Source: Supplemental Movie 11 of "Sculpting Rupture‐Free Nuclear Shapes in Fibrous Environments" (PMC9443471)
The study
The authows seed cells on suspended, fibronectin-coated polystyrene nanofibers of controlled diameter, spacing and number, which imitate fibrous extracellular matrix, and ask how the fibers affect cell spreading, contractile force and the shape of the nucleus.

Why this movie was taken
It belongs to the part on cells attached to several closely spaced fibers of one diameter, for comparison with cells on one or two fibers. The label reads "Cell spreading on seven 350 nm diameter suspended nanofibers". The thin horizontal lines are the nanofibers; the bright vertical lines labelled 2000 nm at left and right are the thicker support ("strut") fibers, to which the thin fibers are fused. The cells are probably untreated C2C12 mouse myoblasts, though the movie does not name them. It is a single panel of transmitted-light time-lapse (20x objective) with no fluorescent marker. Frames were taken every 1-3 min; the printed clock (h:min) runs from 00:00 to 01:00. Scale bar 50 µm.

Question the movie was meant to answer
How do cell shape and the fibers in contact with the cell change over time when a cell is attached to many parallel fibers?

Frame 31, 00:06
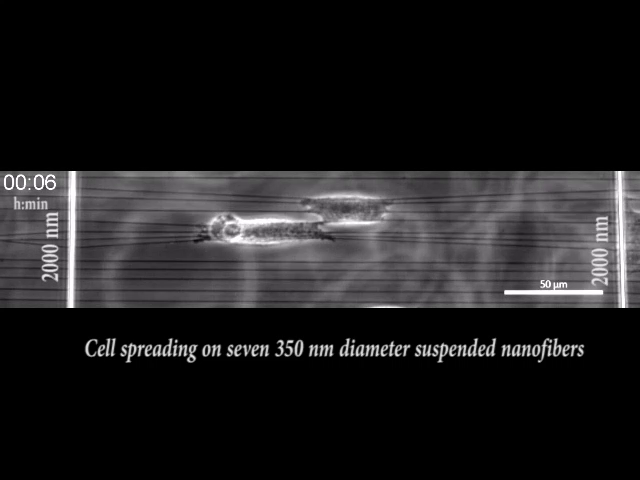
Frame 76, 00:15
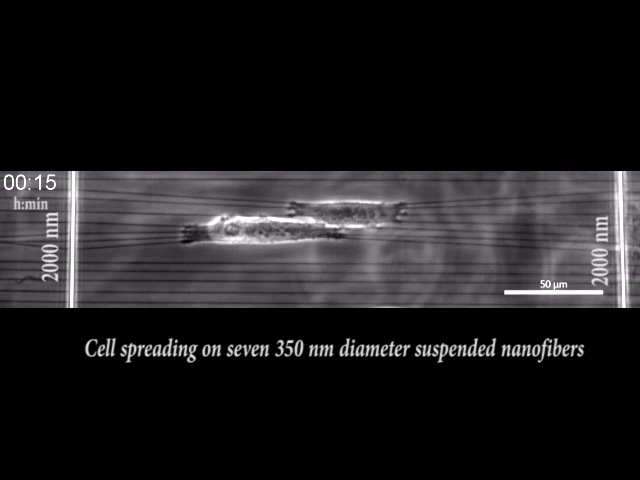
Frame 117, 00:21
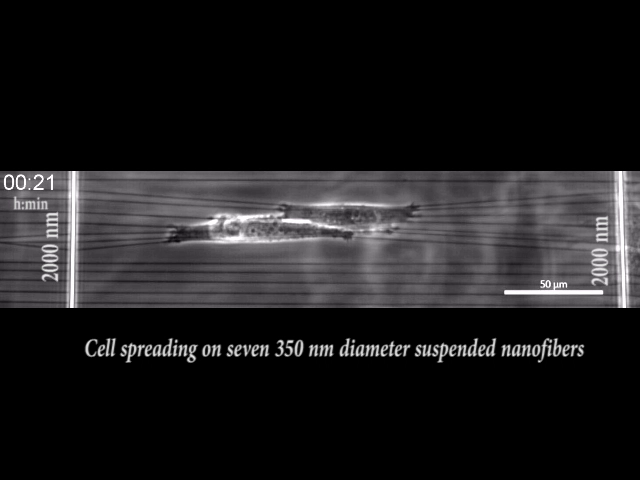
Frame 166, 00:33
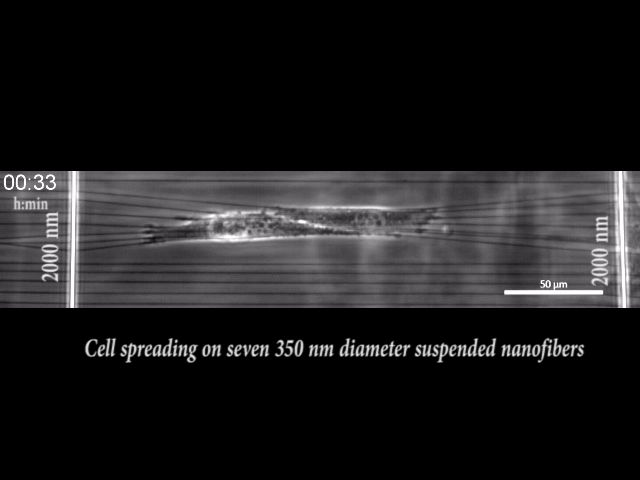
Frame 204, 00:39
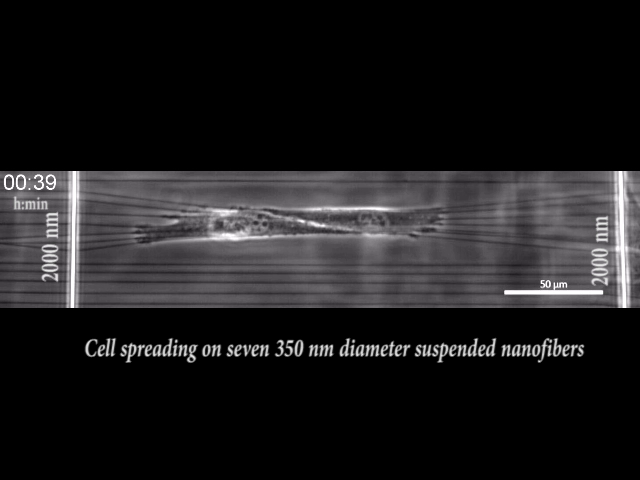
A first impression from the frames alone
One cell's pull may deliver fibers to its neighbor. Seen: the neighbor's first sideways capture (about 00:18) comes from the flank beside its bump, not from its leading tips, and goes to a fiber already held and bent inward by the upper cell. That fiber comes closer to the bump before the thin process crosses to it; fingers on the next fibers follow by 00:30-00:36. Inference: the upper cell's contraction reduces the gap the neighbor must bridge, so two cells on a shared fiber array could cooperate in recruitment without touching. The bump's height could also bring membrane close to the fiber by itself.

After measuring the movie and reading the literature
A contracting cell bends fibers toward its neighbor
In one pair of cells spreading on the same row of tiny fibers, the lower cell bent its first extra fiber largely by itself, but the next fiber had already been pulled about 3 µm toward it, most simply by the upper cell, before it was taken.

The claim was that an upper cell, by pulling on shared fibers, delivers them to its lower neighbor, beginning with the neighbor's first sideways capture. The tests that could show cause (relaxing the upper cell, or moving a fiber toward a lone cell) cannot be made here. What can be asked is which cell moved each fiber. In one pair, the delivery pattern appears in 1 of 2 captures measured.

I traced three fibers above the lower cell in the 21 distinct images and corrected for drift using fibers no cell touched. The view sinks 3.4 px in nine minutes, nearly all the first fiber's visible descent in that time.

For the first fiber, delivery fails. It was attached to the upper cell but almost straight: by 9 min it had moved about 0.3 µm or less, having begun about 2 µm above the halo of the lower cell's bump. It then bent sharply at the bump. Had only the upper cell pulled, it should have moved 1.8 px there by 18 min; it moved 4.8 px. The lower cell is most simply read as touching a nearby fiber and pulling it in, as single cells do on such arrays (PMC7374753). The bend precedes the thin process seen at 21-24 min.

The second fiber fits better. Through 18 min its displacement follows a straight line between strut and upper cell, within about 0.4 px at four positions, by when it had come about 2.8 µm closer. From 21-24 min it exceeds that line, and a finger is visible at 30 min. Beside the bump, however, fiber and cell edge contributed about equally, and a second measure of the bump's edge shows the cell advancing slightly too.

Whether the smaller gap caused capture is untested. The lone cell in Movie 10 took no extra fiber in an hour at about 3.5 µm, but its rounded halo briefly lay nearer another fiber and did not take it either. It is one cell and equivocal. 'Without touching' is wrong: the cells meet at one end from the start, and from 15-18 min the upper cell's prong lies against the lower cell's flank, so climbing by contact is a live rival.

The source paper uses this movie for aspect ratios and treats deflection as one cell's force; Figures 1 and 7 and the supplement text show no pair. Cells influencing neighbors through shared fibers is known (PMC10797481). What remains is one fiber in one pair: a small case of a known kind.

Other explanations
(a) The lower cell spreads sideways by itself regardless of the neighbor (bump height, lateral protrusion). For: explains F fully; beside the bump the flank advanced about as much as G moved. Against as a full account: at the bump G came about 4 µm closer while the halo peak ended where it began. 85% for F, about 35% for G.
(b) Cell-cell contact lets the lower cell climb onto G at the upper cell's prong. For: at 27 min its granular cytoplasm reaches G at x=250-285 beside that prong, before the finger at x=205-220. Against: phase contrast cannot separate overlap from adhesion. About 40%, compatible with delivery.
(c) Apparent approach is stage drift. Raw movement of F through 9 min is almost wholly drift. G from the start, and F from 15 min, move far beyond drift. Excluded for those.
(d) Halo makes the fiber appear displaced near the bump. Against: at 18 min F is displaced 2.9 px at x=150 and 3.8 px at x=190, clear of the bump halo. Under 5%.

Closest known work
Nearest opened: PMC7374753, passages read. On suspended parallel nanofibers a single cell sends lateral 'twines' to neighboring fibers, then bends them inward, raising the number of 'pulled inward' fibers, with a movie of a cell going from four to five fibers. Same: sideways capture from the flank followed by inward bending, matching fiber F. Different: one cell; the passages read do not say that a second cell brings the fiber nearer. PMC10797481 (opened): endothelial cells recruit fibers, and one cell's matrix displacement promotes extension and contact of neighbors in deformable electrospun matrices. Same: one cell's pull on shared fibers affects its neighbor. Different: cells patterned 200 µm apart in a mesh, not one fiber moved a few µm between touching cells. PMC10400639 and PMC6478854 (not opened; search openings only): force transmission or attraction through fibrous matrix. Left as new: one fiber in one pair, shifted about 2.8 µm before the neighbor took it.

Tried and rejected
AGAINST the delivery reading: F barely moved before contact and then moved up to 2.7 times the upper-cell prediction. The flank beside the bump advanced as much as G. A brightness-threshold edge of the bump moved up from about 209 to 206-207 by 24 min, so by that measure the cell closed part of the gap at the bump too. Halo peaks in some bump columns jump by several px. G's worst chord misfit before 21 min is about 0.4 px; H follows its chord to within about 0.5 px until 18 min, then falls short by 0.7-0.9 px at some positions (21-27 min), a limit on the simple chord model. Lone cell: halo within about 2 px of the next fiber above at 0-3 min without capture.
REJECTED MEASURES: phase-correlation drift locked on the overlay or border. Strut positions show sideways drift, not used. Reference traces had glitches at isolated columns, removed by the median. F traces inside the halo (x=225 at 15 min, -1.3 px) were ignored. The right-hand fiber spans were not analyzed. Movies 1, 9 and 12 gave no comparable pair.

